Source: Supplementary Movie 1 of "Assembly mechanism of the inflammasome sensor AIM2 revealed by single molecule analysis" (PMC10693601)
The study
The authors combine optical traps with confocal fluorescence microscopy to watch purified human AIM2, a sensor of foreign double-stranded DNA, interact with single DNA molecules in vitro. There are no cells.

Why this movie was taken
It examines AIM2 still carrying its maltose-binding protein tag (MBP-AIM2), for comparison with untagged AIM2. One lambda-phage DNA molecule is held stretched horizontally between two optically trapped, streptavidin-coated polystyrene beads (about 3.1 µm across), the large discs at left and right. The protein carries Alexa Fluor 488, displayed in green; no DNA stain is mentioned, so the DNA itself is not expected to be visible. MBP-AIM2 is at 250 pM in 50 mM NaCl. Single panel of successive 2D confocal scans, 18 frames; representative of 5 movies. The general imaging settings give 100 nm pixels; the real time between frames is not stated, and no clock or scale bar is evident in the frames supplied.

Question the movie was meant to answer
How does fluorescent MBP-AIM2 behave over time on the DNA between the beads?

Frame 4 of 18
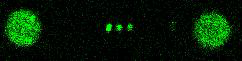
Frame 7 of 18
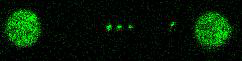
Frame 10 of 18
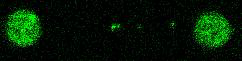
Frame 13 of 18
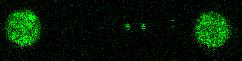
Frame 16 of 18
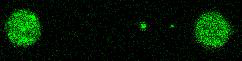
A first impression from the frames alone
Separate bound proteins leave their long-held sites almost together. Seen: the trio holds position for eight scans. The leftmost then shifts in frame 9, the third leaves its site by frame 10, and by frame 11 the close pair is replaced by one spot at neither original position. Molecules about 1 µm apart that unbind independently would not be expected to release within two or three scans after so long a pause. Inference: a shared trigger is possible, such as a small change in flow, tension or buffer, light-induced damage to DNA or protein, or gradual subunit loss that brings each oligomer below a mobility threshold. The last would make part of the preceding dimming real disassembly and not only bleaching; for the related sensor IFI16 the notes cite mobility that falls as clusters grow. Chance on one tether remains possible.

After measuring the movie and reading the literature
Paused DNA-bound protein clusters move and apparently merge
On one stretched DNA, two of three long-paused clusters of a tagged DNA-sensing protein start to slide one scan apart and all the light later ends in one spot, but with one tether and no force or flow record nobody can say whether the starts shared a cause.

What cannot be tested comes first. One tether is available, with no force, flow or laser record, so a shared trigger for these releases can be neither shown nor excluded.

MBP-AIM2 clings loosely to DNA and can slide, while untagged AIM2 stays put (Figs 3, 5). Here three mid-tether spots hold within a few tenths of a pixel for eight scans. Spot 1 then steps 4 px right into frame 9, and spot 3 about 10 px right into frame 10. Spot 2 is still home in frame 10, and the lone spot of frame 11 lies 1-2 px from that home. So 2 of 3 starts are seen; the third is inferred, after its neighbour had come within 6 px.

Two random starts fall this close in 15-17% of cases, and three within three intervals in 6%. Adding the long hold makes it 3% and 0.6%, but that condition was chosen afterwards. Chance stays the leading account. Fig. 7d shows another spot that sat flat for about 35 s before moving.

Direction speaks against plain independent diffusion. All 10 measured free steps go right (p=0.002), and the later steps are unusually even. Weak drift is therefore a serious rival. IFI16 drifts along flow. Yet flow was reported off, spot 4 stays, and the 143 site holds while its neighbour moves. Stiffly trapped beads would hardly register weak flow. Loss of subunits to a common size fits poorly, since spot 4 is as dim as spot 3 and does not move. Light damage is untested.

Brightness adds an unlisted event. In frame 11 the third spot's site becomes 2.4 times brighter and stays so while the left pair loses about half its light; spot 4 never rises that much for that long. Transfer of one cluster is the simplest inference. It needs a 2.5 um hop in one scan, far beyond any other step, and no trail is visible, so new protein landing remains possible. The runner later reaches the same site and is not seen separately from frame 16. Fusion there is likely but unproven: spot 4 brightened almost equally, and the spot's width allows two neighbours.

The source reports MBP-AIM2 diffusion and cites this movie; Fig. 7d already plots tracks that converge and split, without comment. The nearest opened paper is Smc5/6, whose oligomers merge and split on DNA. What remains is one tether's sequence of events: an ordinary kind of behaviour with an undecided cause.

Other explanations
1. Residual flow, drift force or another shared change near frame 9: about 30%.
For: 10 of 10 free steps rightward; runner steps as even as these occur in about 0.3% of simulated Brownian runs; IFI16 shows net motion along flow.
Against: channel 4 flow reported off; spot 4 never leaves; the 143 site holds in frames 11-15 while its neighbour moves. Still beads do not exclude weak flow, since the traps are stiff (0.4 pN/nm); they argue only against a large tension change. Not testable without logs.

2. Real subunit loss to a mobility threshold: about 7%.
For: mobility falls with cluster size in IFI16.
Against: around their starts spot 1 is 4000-5650 units and spot 3 1060-1690, while spot 4 at 866-1866 does not move, so no common brightness threshold. The paper attributes dimming to bleaching. Residence times in Supplementary Table 1 are for AIM2 and do not settle the tagged protein. Bleached intensity is not a molecule count.

3. Light damage to DNA or protein: about 3%. No tether break is seen; no dose series exists, so untested.

4. Raster, focus or compression artefact for the starts: about 5%. Shifts of 4-10 px exceed the 0.2-0.3 px scatter.

Separate question, the frame 11 brightening: transfer from the left pair about 65%, a new oligomer landing with loss or dimming on the left about 25%, noise about 10%. No trail was captured.

Separate question, the end: fusion, or two unresolved neighbours. Fitted width is 1.8-2.0 px in frames 16-18 against 1.4-1.8 before, so neighbours remain possible.

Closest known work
Nearest is PMC9756111 (Smc5/6, Cell Rep 2022, passages opened): oligomers diffusing on dsDNA merge and split (splitting: 10 events on 41 kymograms) and are fairly static at low salt. Same: mobile oligomers that meet and recombine. Differs: unrelated protein; mobility there raised by salt.

PMC10693601 (source, opened): same construct and diffusion; Fig. 7d already plots pauses and converging or splitting tracks. Differs: no timing or merger analysis.

PMC4829420 (IFI16, eLife 2015, passages opened): same family; molecules diffuse, bump into each other and form clusters that become immobile, with net motion along flow. Differs: here paused spots start moving.

PMC7998030 (ORC, abstract only): diffusion and arrest on DNA. Differs: arrest is at origins.

Left as new: only this one tether's sequence of near-coincident starts, one-way motion and convergence. The kind of behaviour is known.

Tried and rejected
- Bead or stage jump: none at frames 8-11. A 0.16 px common leftward bead shift (p=0.03) is opposite and too small.
- Frame repeats, saturation: none.
- Rigid common motion of spots: starts differ in time and size; spot 4 stays.
- Single brightness threshold: contradicted by spot 4.
- Streak between 118 and 142 in frames 10-11: none clear; in frame 11 x=121-126 and 133-137 read 17 and 25. A hop between scan passes is not excluded.
- My earlier use of 'summed brightness' as evidence for final fusion: withdrawn, because spot 4 brightened almost as much (1.62 against 1.69) and spot width allows neighbours.
- Searches for light-induced release and pause-and-move clusters: no matching report in titles and openings.
- The first fit hit an amplitude cap; intensities come from a check.

